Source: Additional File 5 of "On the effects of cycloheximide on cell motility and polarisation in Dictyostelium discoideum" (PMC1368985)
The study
The authors treat Dictyostelium amoebae with cycloheximide, an inhibitor of protein synthesis, and test what it does to endocytosis, cell movement and the placing of signalling and cytoskeletal proteins inside the cell.

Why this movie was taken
It is the no-drug control for actin. Aggregation-competent Ax2 amoebae expressing Actin-GFP settled on a chambered coverglass for about 10 minutes and were then challenged with a micropipette filled with 1 µM cAMP, a chemoattractant; the pipette comes in from the right. (The caption also says "in the presence of cycloheximide", which conflicts with its own title and is probably a copying slip.) Single panel: DIC in grey merged with confocal fluorescence, coloured from red (low intensity) to white (high intensity). Actin-GFP is used to follow actin and its polymerisation. Optical sections, 60x objective, stated as one every 2 s and played at 6 frames per second; the file contains many repeated frames. No clock or scale bar.

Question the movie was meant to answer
In an untreated cell, how do the distribution of actin, the cell's shape and its position behave in relation to the cAMP pipette?

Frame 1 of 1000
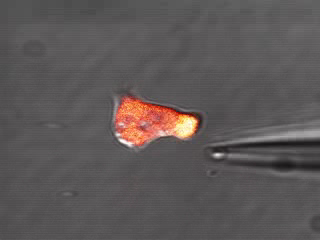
The system is a single aggregation-competent Dictyostelium amoeba, a starved cell that hunts for cAMP in order to join its neighbours. From other work, cAMP binds G-protein-coupled receptors spread over the whole surface, and signalling through Ras, PI3K and parallel pathways activates Rac and SCAR/WAVE, so Arp2/3 builds branched actin on the side facing the source. That network pushes the membrane out as a pseudopod, while myosin II contracts the sides and rear. Actin-GFP labels monomer and filament alike, so a local excess above the cytoplasmic haze is the sign of polymerised actin. The experiment asks whether an untreated cell places this actin, its shape and its movement according to the pipette.

The cell is already polarised. It has gathered actin into a blunt pseudopod at its narrow end, the part nearest the pipette tip, where Actin-GFP is far brighter than in the body. The broad opposite end holds dimmer, diffuse actin, with darker patches that are probably vacuoles or the nucleus excluding the probe. The pseudopod points slightly to one side of the tip. One frame cannot show whether cAMP induced this front or the cell already had it; a turn toward the tip would favour guidance.

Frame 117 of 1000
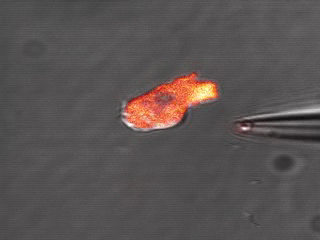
The cell first steers its existing front toward the cAMP source, then abandons it and builds another where the source goes next; both responses favour guidance over a fixed front. While the tip stays, the pseudopod lengthens and bends toward it, with the brightest Actin-GFP at the corner nearest the tip. After the pipette is lifted and moved to the other flank, that excess fades over about 10 s until the signal is nearly even, while the outline stays extended, so filaments have probably depolymerised faster than new ones formed once stimulation weakened. When the tip comes close to the flank, a thin actin rim there grows within a few seconds into a strongly actin-rich pseudopod, and the dim former front draws in.

The pipette then moves away ahead of the cell. The new pseudopod lengthens and splits: the projection pointing toward the old tip position dims, and a neighbouring lobe, angled more toward the new one, holds the brightest actin. The body realigns behind it, though the rear has advanced only a small fraction of the cell's length. The cell probably steers here by favouring one branch, with Ras and Rac activity renewed on the better-stimulated side; neither is labelled.

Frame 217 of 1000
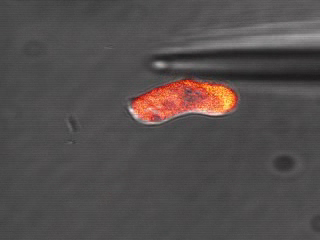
The cell steers its existing front into the cAMP source, loses much of that front's drive when the source is taken away, then begins to revive it on the side where the source returns. The side projection is absorbed, leaving one Actin-GFP-rich pseudopod that bends toward the tip until its brightest corner is the one nearest the pipette. This is gradual steering of a front, unlike the earlier replacement. The body arches and lengthens behind it, and the dark, probe-poor patches shift forward while the rear gains little, so cytoplasm is probably flowing into the front ahead of rear retraction.

Once the pipette is lifted, the front stops advancing, rounds off and loses most of its actin excess within about 10 s. Branched filaments probably turn over there without enough renewed Rac–SCAR/WAVE input, supporting the earlier idea that the actin excess needs continued stimulation. With the tip now being lowered beside the opposite flank, the cell straightens and its front swings slightly to that side. The actin cap there strengthens again, most of all on the side facing the tip, so the old front probably responds first because residual polarity keeps it excitable; no clear new pseudopod has formed.

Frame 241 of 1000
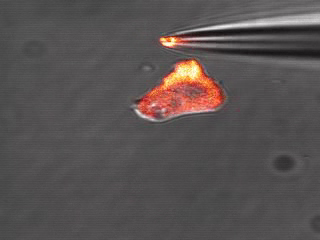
The cell replaces its front a second time, breaking out of the flank now facing the cAMP source. Actin-GFP first gathers as a thin rim on the mid-flank while the pipette is still out of focus. Once the tip is lowered, this patch bulges, then grows quickly into a tall pseudopod with the brightest actin in the cell, as expected of new, probably Arp2/3-built, filaments pushing the membrane out. The signal on the glass tip is not cellular actin.

The two fronts coexist at first, and the old one dims and draws in only as the new one strengthens. That suggests competition, perhaps for actin regulators or through membrane tension, on top of the earlier loss of stimulation. The tail stays dim and in place, so the body becomes triangular. The pseudopod emerges from mid-flank although the tip lies more toward the tail, so existing polarity probably still makes the rear less responsive.

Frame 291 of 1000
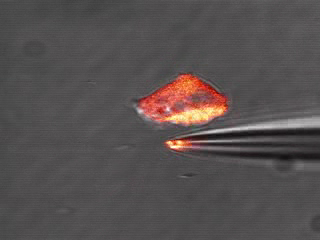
The cell reverses its polarity a third time, and here losing the old front and building the new one separate in time. While the pipette stays close, the pseudopod remains actin-rich. Once the tip is lifted across to the opposite flank, Actin-GFP there fades until it nearly matches the body, before any new front appears. Loss of stimulation can therefore dismantle the actin without a rival, so competition is not required for dimming. The pseudopod keeps most of its height at first and draws in mainly as the new front forms, so competition, membrane tension or myosin II contraction may act on retraction instead.

As the tip is lowered, a thin actin rim lights up along the facing flank, then rapidly becomes a broad, bright band that bulges the formerly straight edge outward. Probably many sites there activate Rac–SCAR/WAVE together. The tail again stays dim and in place, supporting its lower responsiveness.

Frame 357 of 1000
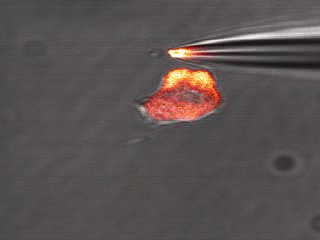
The cell focuses its broad actin band into one pseudopod, then reverses polarity a fourth time when the source changes sides. The band, which had lit up along the flank, narrows into a tapering, Actin-GFP-rich projection, so probably a few sites outcompete their neighbours for Rac–SCAR/WAVE activity. It grows out on the side away from the tail, although the tip lies nearer the tail, again suggesting a less responsive rear.

The projection stays bright just after the pipette is lifted, then dims and shortens to a stub while the opposite flank rounds and brightens only faintly. Retraction can therefore start before a strong rival appears, which softens my earlier view that it mainly accompanies the new front. Myosin II contraction or membrane tension may pull it in.

Once the tip is lowered, the facing flank quickly raises a two-lobed, actin-rich pseudopod, probably from two neighbouring assembly sites, and the stub disappears. The tail stays anchored, so the cell keeps repolarising with little net travel.

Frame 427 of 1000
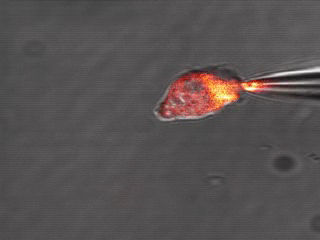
The cell moves its front a fifth time, now by about a quarter turn, which sets the new front roughly opposite the tail. First the two lobes fuse into one broad, actin-rich front, so the neighbouring assembly sites merge rather than one winning. Once the pipette is withdrawn, that front narrows and loses its Actin-GFP excess until the signal is nearly even, again with no rival present. Some dimming could come from the front leaving the optical section.

When the tip returns beside the cell, a sharp actin crescent appears along the facing edge, then thickens into a wedge-shaped pseudopod reaching the tip. The cell body looks brighter while no front exists and dimmer after the crescent forms, suggesting that filaments draw on a shared, recycled actin pool.

The old front rounds into a shoulder. The tail narrows and is drawn forward by about a fifth of the cell's length, probably through myosin II contraction. Tail and front now lie on one axis and the whole cell shifts, so alignment probably helps to turn repolarisation into travel.

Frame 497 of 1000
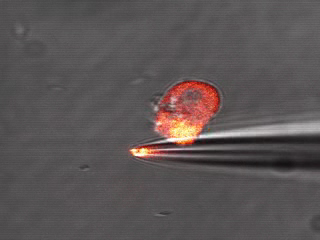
The cell reverses its front a sixth time, and this time it also dismantles its tail. After the pipette leaves, the old front again loses its Actin-GFP excess before any rival appears, consistent with dependence on continued stimulation. With the tip now out beyond the tail end, the first new actin gathers at the corner between the old front and the facing flank, the part of that flank farthest from the source. Residual front polarity probably makes this region easier to excite.

A second patch then lights up closer to the tail. Within a short time the actin is concentrated between these sites in one bright pseudopod, which reaches the pipette shaft rather than its tip, so steering is still incomplete. The old front becomes a smooth, dim dome, probably rounded by cortical tension and myosin II, and the pointed tail is drawn in. The flank beside it gains some actin, so the rear's lower responsiveness is a bias that the cell can overcome, not a fixed property.

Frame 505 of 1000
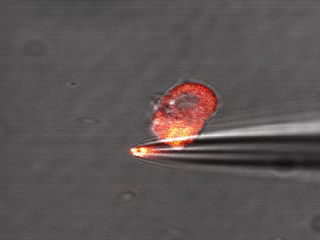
The cell keeps moving as a whole toward the source: its front advances and its rear follows in the same step. The Actin-GFP-rich pseudopod pushes a little farther against the pipette shaft, and its leading edge shifts slightly toward the tip, so steering probably continues. The dome that used to be a front draws in by a smaller distance, continuing a retraction that was already under way while the new pseudopod formed, and the dark, probe-poor patch moves forward with it. The old front has apparently taken on the role of a rear, with myosin II contraction probably pulling it in, although neither myosin nor adhesion is visible.

The actin peak looks slightly narrower and weaker, but a change this small could be noise, focus or overlap with the glass. Most frames here are repeats, so this is one step of about 2 s, too little to show sustained travel.

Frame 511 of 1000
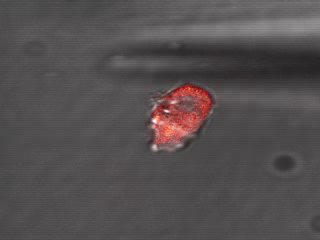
The cell's sixth front loses its actin excess unusually abruptly when the source is withdrawn, with no rival front present, but much of this drop is probably the cell shifting relative to the optical section. Actin-GFP at the pseudopod falls and becomes patchy in the first 2 s step after the pipette is lifted, then fades further as the raised pipette crosses to the dome side. Earlier fronts took about 10 s to fade, and the body then brightened or held steady. Here the dome dims too, and the whole cell's in-section signal falls by about a third. Disassembly after loss of Rac–SCAR/WAVE input may contribute, but this step cannot time it.

The front has not collapsed. It keeps its length, squares off and extends one corner slightly, while the dome still draws in a little, perhaps through remaining filaments, adhesion and myosin II contraction. The outermost front margin shows in DIC but carries little Actin-GFP, as expected if it lies outside the section; a thin or bleb-like, actin-poor edge remains possible.

The dome now faces the out-of-focus pipette but shows no clear new actin rim, so the cell has not yet visibly repolarised.

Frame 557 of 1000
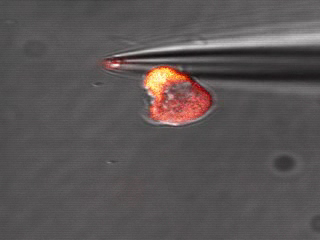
The cell reverses its front a seventh time, turning the dome that had just served as its rear back into a leading edge. Rear identity is therefore quickly reversible. While the pipette is still being lowered, Actin-GFP stays nearly even and the old front shortens only slightly. A few seconds after the tip comes into focus, a compact actin cap appears on the dome, under the pipette shaft, then swells into a large pseudopod that bends toward the tip. Like the sixth front, it starts roughly 50° off the direction of the tip; within about 10 s it has turned to about 30°. Probably local Rac–SCAR/WAVE activity first ignites where existing polarity or the nearest membrane allows, and is then steered by the cAMP difference.

Most of the old front's collapse coincides with the cap's appearance, favouring tension or myosin II contraction coupled to the new front. It briefly leaves thin spikes, probably retraction fibres at lingering adhesions, before becoming a smooth, dim rear. The body's Actin-GFP fades as the pseudopod brightens, again consistent with a shared actin pool.

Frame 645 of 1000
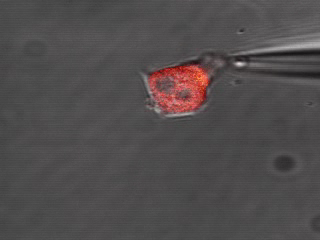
The cell moves its front an eighth time, by roughly a quarter turn, then extends it to the pipette. The seventh pseudopod lengthens and stays actin-rich even while the pipette is lifted and withdrawn. Its Actin-GFP excess fades over about 10–13 s, by the time the tip comes down beside the other flank. Most earlier fronts faded at a similar pace, so lingering cAMP, slow signal decay or filament turnover could set it. The body brightens as the front fades, again fitting a shared pool.

Actin then reappears along the edge joining old front to facing flank, strongest at the corner nearest the tip, as if residual polarity and the new gradient both contribute. The old front shrinks to a corner while the opposite edge stays put.

The new projection reaches the tip, but its outer part shows only in DIC, dark and blurred, leaving weak Actin-GFP at its base. The whole cell's in-section signal falls by more than a third as this happens, so the projection has probably risen out of the optical section toward the tip and the dimming need not mean depolymerisation; an actin-poor bleb is less likely but possible.

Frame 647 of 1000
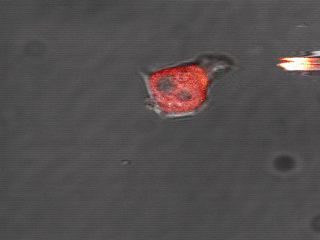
The cell keeps its eighth projection after the cAMP source is pulled back. The outer part stays attached, reaches slightly farther and curves a little toward the withdrawn tip, so it is a real cell extension and is not simply stuck to the glass. It now looks crisper in DIC yet still shows no Actin-GFP, not even the cytoplasmic haze. This weakens the earlier bleb alternative, because a bleb within the optical section would still contain soluble probe. More likely the projection arches above the section, or is too thin there to register, so its actin cannot be judged.

At the projection's base, the small Actin-GFP excess fades toward the body level. Filaments may be turning over as stimulation weakens, but actin moving out of the section could look the same. The body, its dark patches and the opposite edge stay in place, so the cell has extended without yet pulling its mass forward. This is only one step, too short to show whether the projection will persist.

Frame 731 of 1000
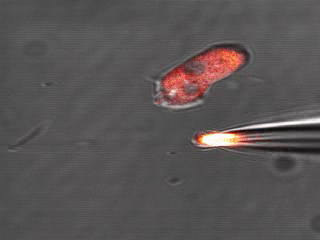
The cell converts its eighth projection into a real leading front and shifts its body toward it. While the tip stays ahead, the projection shortens slightly, and Actin-GFP appears inside it as a faint patch separated from the body by a probe-poor neck. This supports an arch that has come down into the optical section, probably touching the substrate at its far end, and argues against an actin-poor bleb.

The neck then appears to fill in a single 2 s step, and an actin cap appears at the front. The whole cell dims and the glow of the pipette changes just before, so a shift in the section probably contributes, and the speed cannot be read as cytoplasmic flow. The new form lasts, however: one dark, probe-poor patch lies nearer the projection's base, the squarish body stays elongated and the tail draws in a little over the following steps, so mass does move forward, probably helped by contraction at the rear.

The actin cap still marks the front after the tip has swung round to the other flank, so loss of actin again lags behind withdrawal. The cap then spreads and dims. The flank facing the nearby tip shows no clear actin rim, so a ninth reversal has not visibly begun.

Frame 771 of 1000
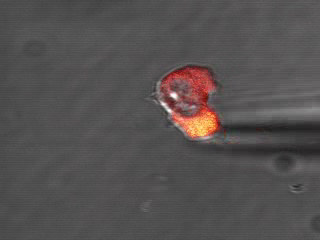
The cell reverses its front a ninth time, now choosing between two rival sites. The old front's remaining Actin-GFP excess evens out before any rival appears. Two small actin patches then light up almost together on the tip-facing flank, one toward the old front and one in the rear half, nearer the tip. Both start to bulge, but the rear-half patch swells into a pseudopod reaching the pipette, while the other dims, stops growing and is left as a small, ragged shoulder beside the old front. Unlike the two merging lobes earlier, one site wins, probably because stronger cAMP input lets it capture more Rac–SCAR/WAVE activity. Proximity here outweighs any residual front advantage, further evidence that rear insensitivity is only a bias.

The old front draws in as the patches grow, and the body dims as the pseudopod brightens, again consistent with coupled retraction and a shared actin pool. The far edge stays nearly fixed, so mass is redistributed more than the cell travels. The pseudopod is still actin-rich just after the pipette is lifted.

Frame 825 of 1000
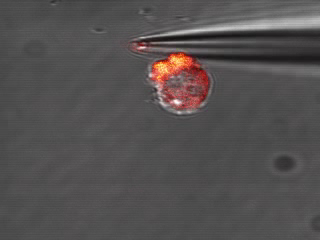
The cell reverses its front a tenth time, building the new one at the end opposite the ninth. After the pipette crosses over, the ninth front stays extended while its Actin-GFP excess fades gradually and the body brightens, as if filaments return subunits to the shared pool. Only a small remnant is left when the tip comes into focus and a weak actin rim appears along the facing edge.

The switch then becomes abrupt. The rim swells into two actin-rich lobes, one reaching the shaft and one lying closer to the tip side, and the body dims again. Over the same short step the old front collapses, briefly trailing a thin strand, probably a retraction fibre, and its dark, probe-poor patch moves back into a rounded body. Slow actin loss followed by rapid withdrawal again suggests that disassembly alone does not retract a front; tension or myosin II contraction coupled to the new front probably does. Neither lobe has yet won, so steering toward the tip remains unfinished.

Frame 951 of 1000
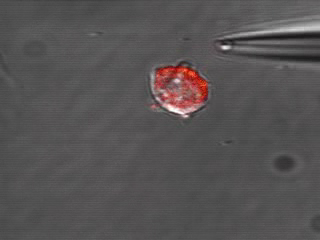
The cell completes an eleventh reversal and starts a twelfth. Its two rival lobes merge into one actin-rich front on the side nearer the tip, so they fuse, and neither wins outright. After the pipette leaves, that front's Actin-GFP excess spreads into a nearly even, brighter body before any rival appears, again fitting a shared pool.

With the tip beyond the opposite end, a weak actin crescent forms there and grows into a short, compact pseudopod. The body dims, and the old front becomes a smooth dome. Once the source is withdrawn, the pseudopod's actin fades while its outline remains extended at first. The outline then tapers gradually to a small spike before any new actin rim is clear, and the spike shrinks further as the rim lights up on the flank facing the relocated tip. Retraction here follows actin loss and does not need an established rival, though focus could contribute to the fading.

The new rim is broad and modest, with no dominant pseudopod yet. A small bump beside it lacks Actin-GFP, so it may be a bleb or lie outside the section. Repeated reversals have not visibly exhausted the cell's ability to respond.

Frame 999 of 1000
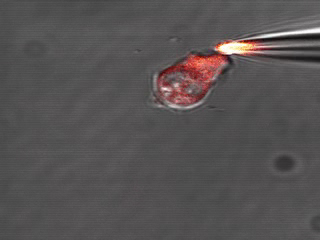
The cell completes its twelfth reversal by turning a broad actin rim into one pseudopod that reaches the tip. The rim first strengthens while the small bump beside it swells, still lacking Actin-GFP. The whole region then lifts outward; the bump becomes a dim lobe and is absorbed, while the brightest actin shifts to the tip-facing corner. Local Rac–SCAR/WAVE activity probably favours that side. The bump could have been a bleb later filled with actin, or a fold that came down into the section.

The old front's spike vanishes as the pseudopod rises and the body dims, again fitting coupled retraction and a shared pool. The pseudopod then tapers and its actin excess weakens although the tip is still there, so withdrawal is not the cause; spreading, adaptation or rising out of the section are possible.

The rear barely moves. Across the movie, actin and shape follow the pipette closely, while the cell's position follows much less.

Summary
This aggregation-competent amoeba aims its cytoskeleton at a movable cAMP source. From other work, cAMP receptors signal through Ras and Rac to SCAR/WAVE and Arp2/3, which build branched actin, while myosin II contracts the rear; only actin is labelled here. At frame 1 the cell already has an Actin-GFP-rich front near the tip, which it bends toward the tip. Over 1000 frames it relocates its front about twelve times, mostly to the opposite flank, sometimes by a quarter turn (frames 427, 645). The usual cycle is loss of the old front's actin excess over about 10–13 s after the pipette leaves, a new rim or patch on the facing side, then a pseudopod while the old front draws in. A dome that served as the rear at frame 505 leads again by 557. The final pseudopod reaches the tip by 999. Each image is repeated for about five file frames, so at the stated 2 s per image the movie spans roughly 400 s.

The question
The movie answers clearly for actin and shape, and partly for position. Actin-GFP concentrates on the side facing the pipette and relocates when the source does (frames 117, 241, 291, 557, 771). Shape follows: the facing flank bulges into a pseudopod and the old front retracts. Aim is imperfect: the fronts at 497 and 557 start about 50° off the tip and are steered afterwards, and responses lag, as at 731, where the nearby flank is still quiet. The body advances modestly, most between frames 1 and 217 while the source stays to one side, then around 427 and 731, and ends about two-thirds of its initial length from its start, because the source keeps changing sides. The movie shows one cell, without a buffer-filled pipette. In the companion cycloheximide movie (Additional File 4), one cell stays nearly round, raises only brief actin caps or small bulges and barely moves, so the large shape changes here are not shared by that treated cell.

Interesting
1. The cell often loses a front's actin excess before retracting it (117, 291, 825), so disassembly alone may not retract a front; tension or myosin II may be needed. Retraction sometimes precedes a strong rival (357, 951), so a new front is not always required. I am moderately confident, since focus contributes in places: at 511 the whole cell dims with the front. In neutrophils, membrane tension from one protrusion inhibits actin assembly elsewhere (PMC4900667). Test: image fronts in 3D with labelled myosin II, in wild-type and myosin II-null cells.

2. The body tends to brighten as a front fades and dim as a new one grows (427, 771, 825), suggesting a limited, recycled actin pool. The pattern is clearest around 250–500 and after 750; it is not clear in the first 250 frames, and at 511 and just before 645 the whole cell dims instead. I am moderately confident about the pattern but less about the cause, because bleaching, thickness and focus also change brightness, and body brightness is less than half its starting level by the end. Test: measure volumetric Actin-GFP against a soluble reference protein, and photoactivate actin in one front.

3. Neighbouring actin sites sometimes merge (427, 951), but at 771 the one nearer the tip wins. Spacing or gradient steepness might decide. This is speculative, from few events. Test: apply controlled two-source gradients while imaging active Ras and SCAR/WAVE.

